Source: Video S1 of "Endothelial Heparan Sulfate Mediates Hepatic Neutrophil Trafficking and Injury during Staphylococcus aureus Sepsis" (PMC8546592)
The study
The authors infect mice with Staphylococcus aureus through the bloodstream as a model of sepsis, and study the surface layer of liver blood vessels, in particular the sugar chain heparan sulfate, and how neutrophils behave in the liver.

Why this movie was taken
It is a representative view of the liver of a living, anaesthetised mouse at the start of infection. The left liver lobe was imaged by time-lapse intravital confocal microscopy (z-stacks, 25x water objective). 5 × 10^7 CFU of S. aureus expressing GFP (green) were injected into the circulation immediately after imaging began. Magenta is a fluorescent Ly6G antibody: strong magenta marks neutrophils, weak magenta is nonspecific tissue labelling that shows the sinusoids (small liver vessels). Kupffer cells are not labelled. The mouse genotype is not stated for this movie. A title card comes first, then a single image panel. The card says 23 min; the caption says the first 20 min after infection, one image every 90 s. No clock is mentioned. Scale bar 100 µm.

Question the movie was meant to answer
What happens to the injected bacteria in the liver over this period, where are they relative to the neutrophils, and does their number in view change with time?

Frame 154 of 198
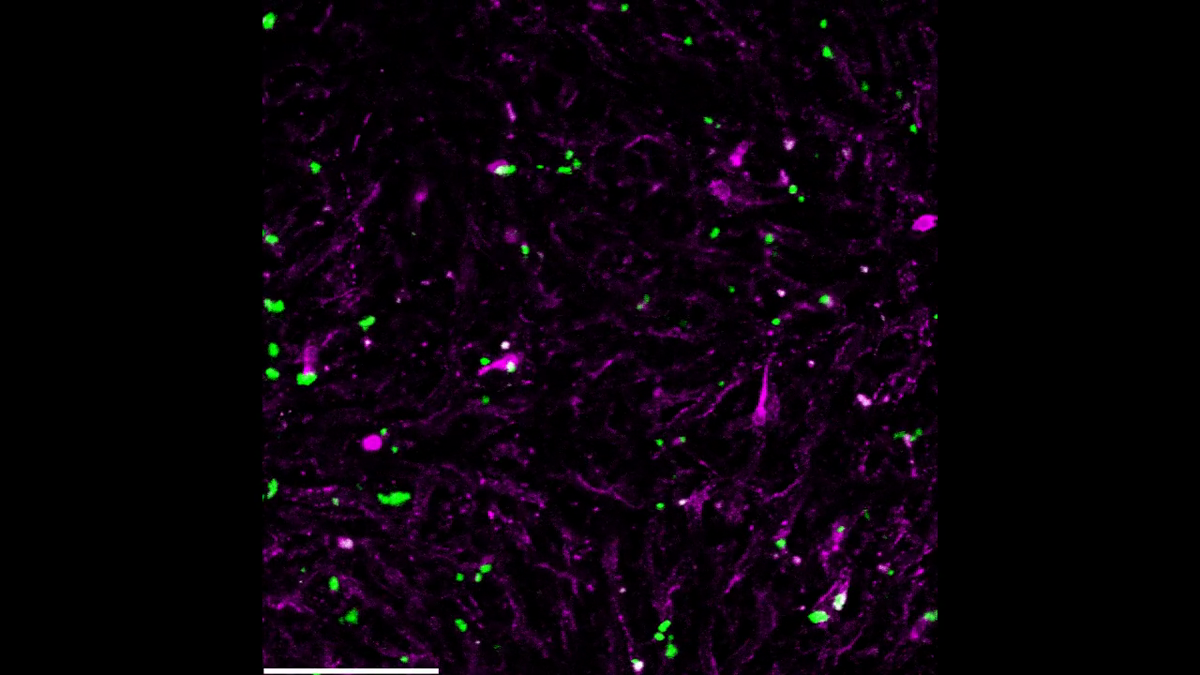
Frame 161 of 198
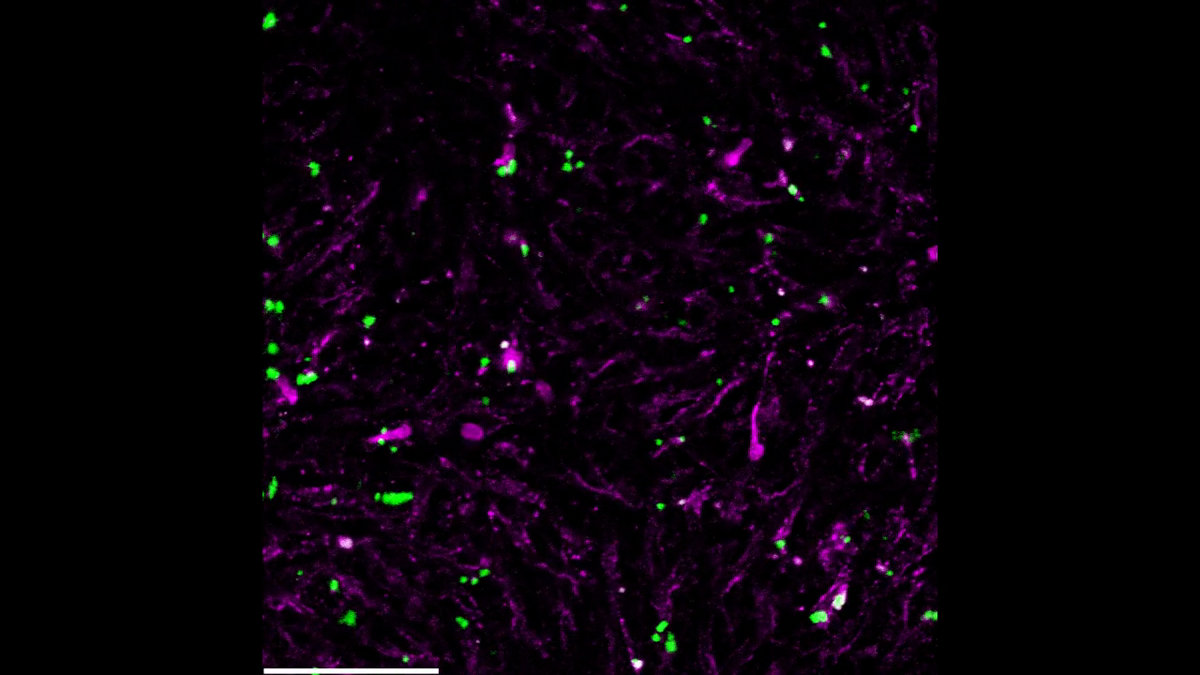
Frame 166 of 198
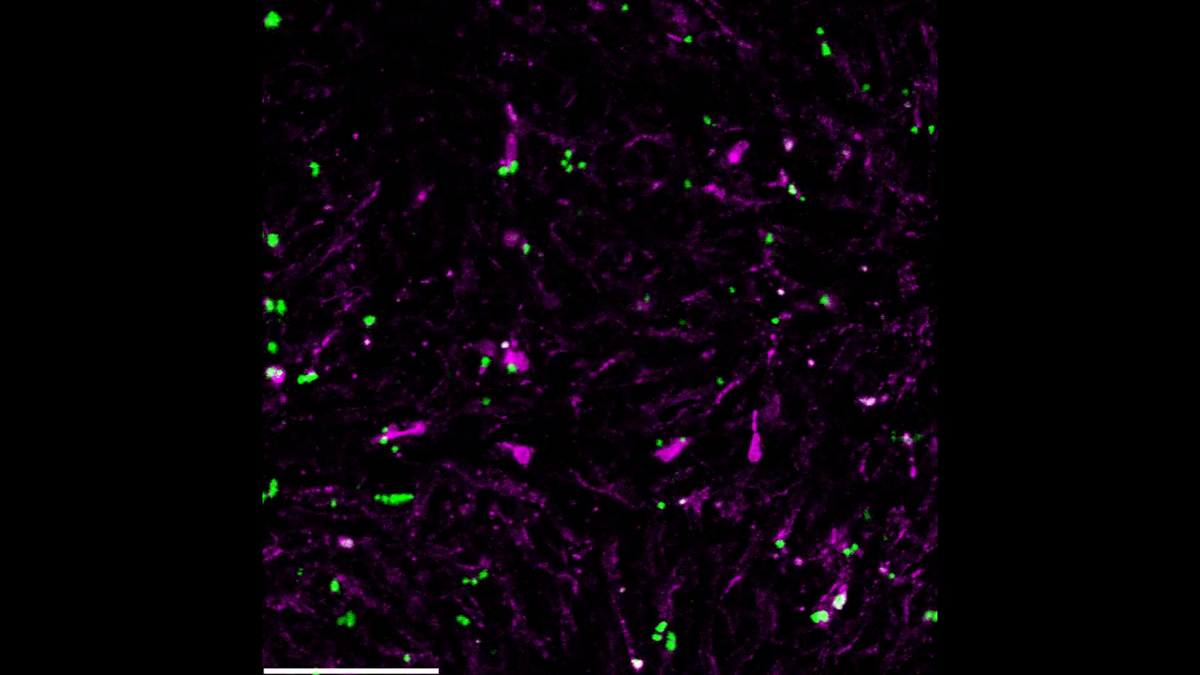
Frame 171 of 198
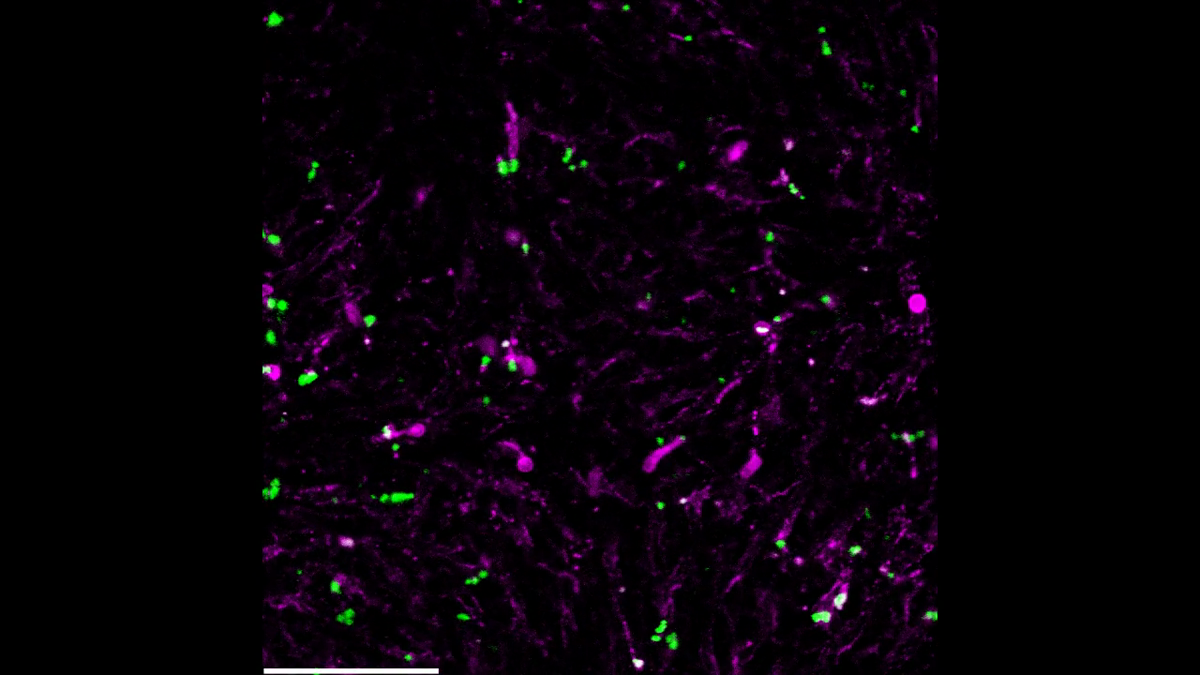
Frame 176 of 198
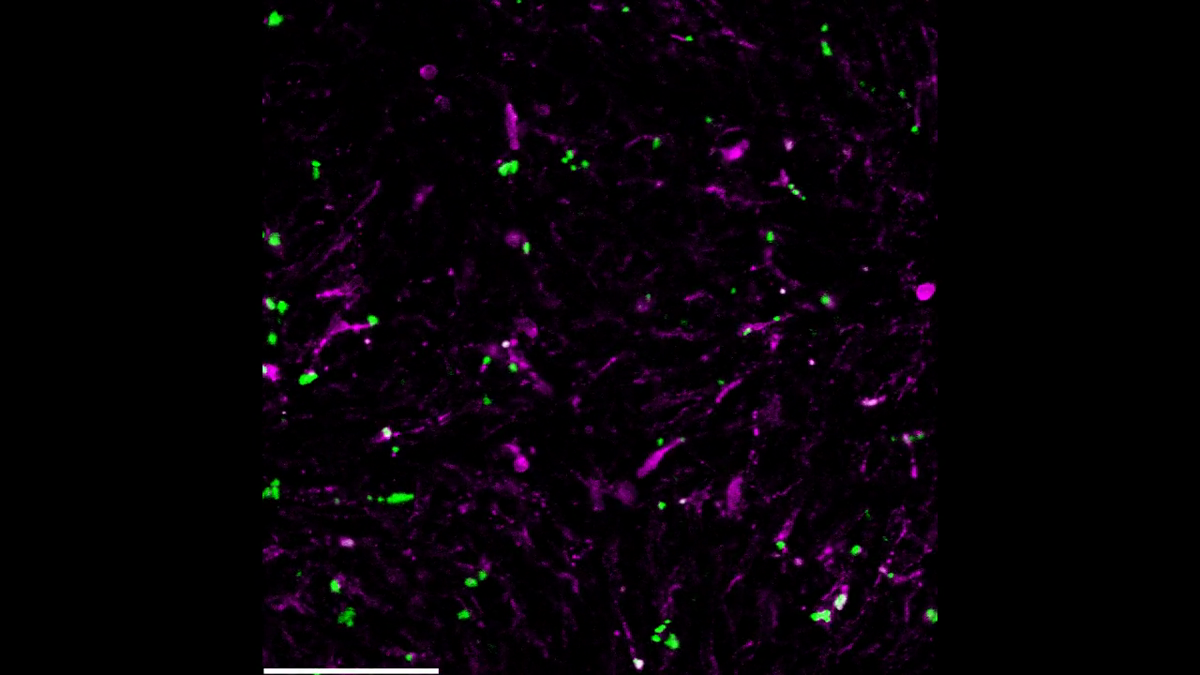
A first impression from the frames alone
One GFP spot, nearly still for many images, then travels over 100 µm in a steady direction without a Ly6G-bright cell. Frames: the spot barely shifts from about frame 130 to 154, then advances in almost every image to 192, keeping a smooth heading while neighbouring GFP spots stay fixed, so tissue drift cannot explain it. It covers about 125 µm, near 7 µm/min if images are 90 s apart. No Ly6G-bright cell rides with it. It heads up while the nearby tailed neutrophil crawls down, which weakens a simple shared-flow explanation, although they may be in different vessels. Established: free blood flow is far faster, and patrolling monocytes crawl at roughly this rate. Inference: an unlabelled mobile leukocyte (monocyte, or a Ly6G-low cell) may be relocating captured bacteria, a second transport route besides neutrophils; slow sliding along endothelium remains possible.

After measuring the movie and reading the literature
Bacteria clump crawls without a visible neutrophil
In a live infected mouse liver, one glowing spot of bacteria (1 of 97 spots tracked in this movie) lingered near one place and then crept about 140 µm past stationary bacteria with no labelled neutrophil around it; what moved it was not seen.

What moved this spot cannot be tested here: no other cell type and no plasma is labelled, and single z-planes are not available. The movement itself is clear.

Most bacteria that reach the liver stop and stay. One GFP spot, 1 of 97 tracked in this movie and 1 of 256 across three infected movies, travels over 100 µm. It lingers right of centre until about frame 154, then moves up and left to the last image, 142 µm net along a 147 µm path. Drift is about 2 pixels and neighbours stay fixed. In nearly every step one candidate lies within reach, the next is at least 28 µm off, and the old position goes dark. The first reader's track is right, except that the earlier phase includes a loop of up to 15 µm and identity before frame 147 is less certain.

No Ly6G-bright cell accompanies it. Local magenta excess has a median of 1 grey level, within the random spread, against 90 for the paper's own neutrophil carrying bacteria. Magenta fades late in the clip, so the late absence is weak, but it already holds at 154-171. A poorly stained neutrophil remains possible.

The speed is uncertain twofold, 6.5 or 12 µm/min, because the caption and title card disagree. Both are crawling speeds, near 12 µm/min for patrolling monocytes in microvessels, but faster than mobile CX3CR1+ cells in healthy liver, 2.8 µm/min. The track is also straighter than usual patrolling, and liver Ly6C-high monocytes were near zero at time zero. These three points weigh against a monocyte; a narrow vessel may explain the straightness, and Ly6C-low cells were not counted. The changing size and a brief split fit several bacteria on a cell or a loose clump.

I still favour an unlabelled crawling leukocyte, at about even odds. Sliding along the vessel wall, perhaps with platelets, is the main rival.

Repetition is poor. S3 part 2 has one smaller Ly6G-free spot that moves 48 µm, more slowly; S2 and S3 part 1 have none comparable.

The paper reports neutrophils carrying bacteria and fixed capture by Kupffer cells, and plots no bacterial tracks. What is left as new is a single long track without Ly6G signal: a real but modest lead, which monocyte and plasma labels with images every few seconds could settle.

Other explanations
1. Bacteria alone, clumped or with platelets, sliding or detaching and re-attaching along endothelium, about 25%. For: straight path, no carrier seen, uneven steps, changing size and temporary splitting also fit a loose clump. Against: a pause over about ten images, then steps within 1-17 µm, far below free flow. Untested because there is no flow marker; the opposite course of a nearby neutrophil is weak evidence.
2. A neutrophil with too little Ly6G stain, about 18%. For: one antibody dose before infection; displayed magenta fades, mean red 17 to 3 between 154 and 193, so the late absence is weak. A bright magenta structure lies some 15 µm away in images 161-169, though it does not travel with the spot. Against: no halo at 154-171 while red is still 13-17.
3. A moving Kupffer cell, about 3%: unlabelled; established knowledge treats them as fixed.
4. Different bacteria at successive positions, about 3%: against, one candidate and emptied old positions, but images are 48-90 s apart.
5. Drift or stage motion, under 1%: about 2 px against 246 px.

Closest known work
Nearest: PMC8546592 (source, opened): neutrophils carry bacteria through liver vessels. Same relocation; left as new is one long track with no Ly6G signal.
PMC5742122 (opened): monocytes patrol vessels slowly, with or against flow; same speed range, bacteria in liver not shown in passages read.
PMC10945343 (opened): mobile CX3CR1+ cells in liver vessels, 2.8-7.9 µm/min; fibrosis, not infection.
PMC4389265 (opened): Kupffer cells catch most S. aureus at once; no travelling carrier in passages read.
PMC7527534 (opened): review; iNKT cells crawl in sinusoids; not shown carrying bacteria in passages read.
PMC5958313 (opened): LysM-GFP cells move from sinusoids into Listeria foci at day 3; later stage, no carried bacteria tracked in passages read.
PMC1073691 (iNKT patrolling): tried, not available.

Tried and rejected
Linking all GFP spots: the other listed main-movie tracks reach only 22-29 µm, near the 22 µm selection limit, so this spot (129 µm by the linker, which ends one image before the dedicated track) is exceptional; that is also evidence against a common transport route. Several S3 part 2 tracks were inflated by field shifts of up to 20 px. A magenta dip 6-10 µm from the spot (7.3 against 11.5 further out) could be an unstained cell's outline but had no null test, so it is not used. Red signal inside the spot looks like compression texture. Searches for bacteria carried by Ly6G-negative cells in liver found no match, in titles and abstracts of open papers only.

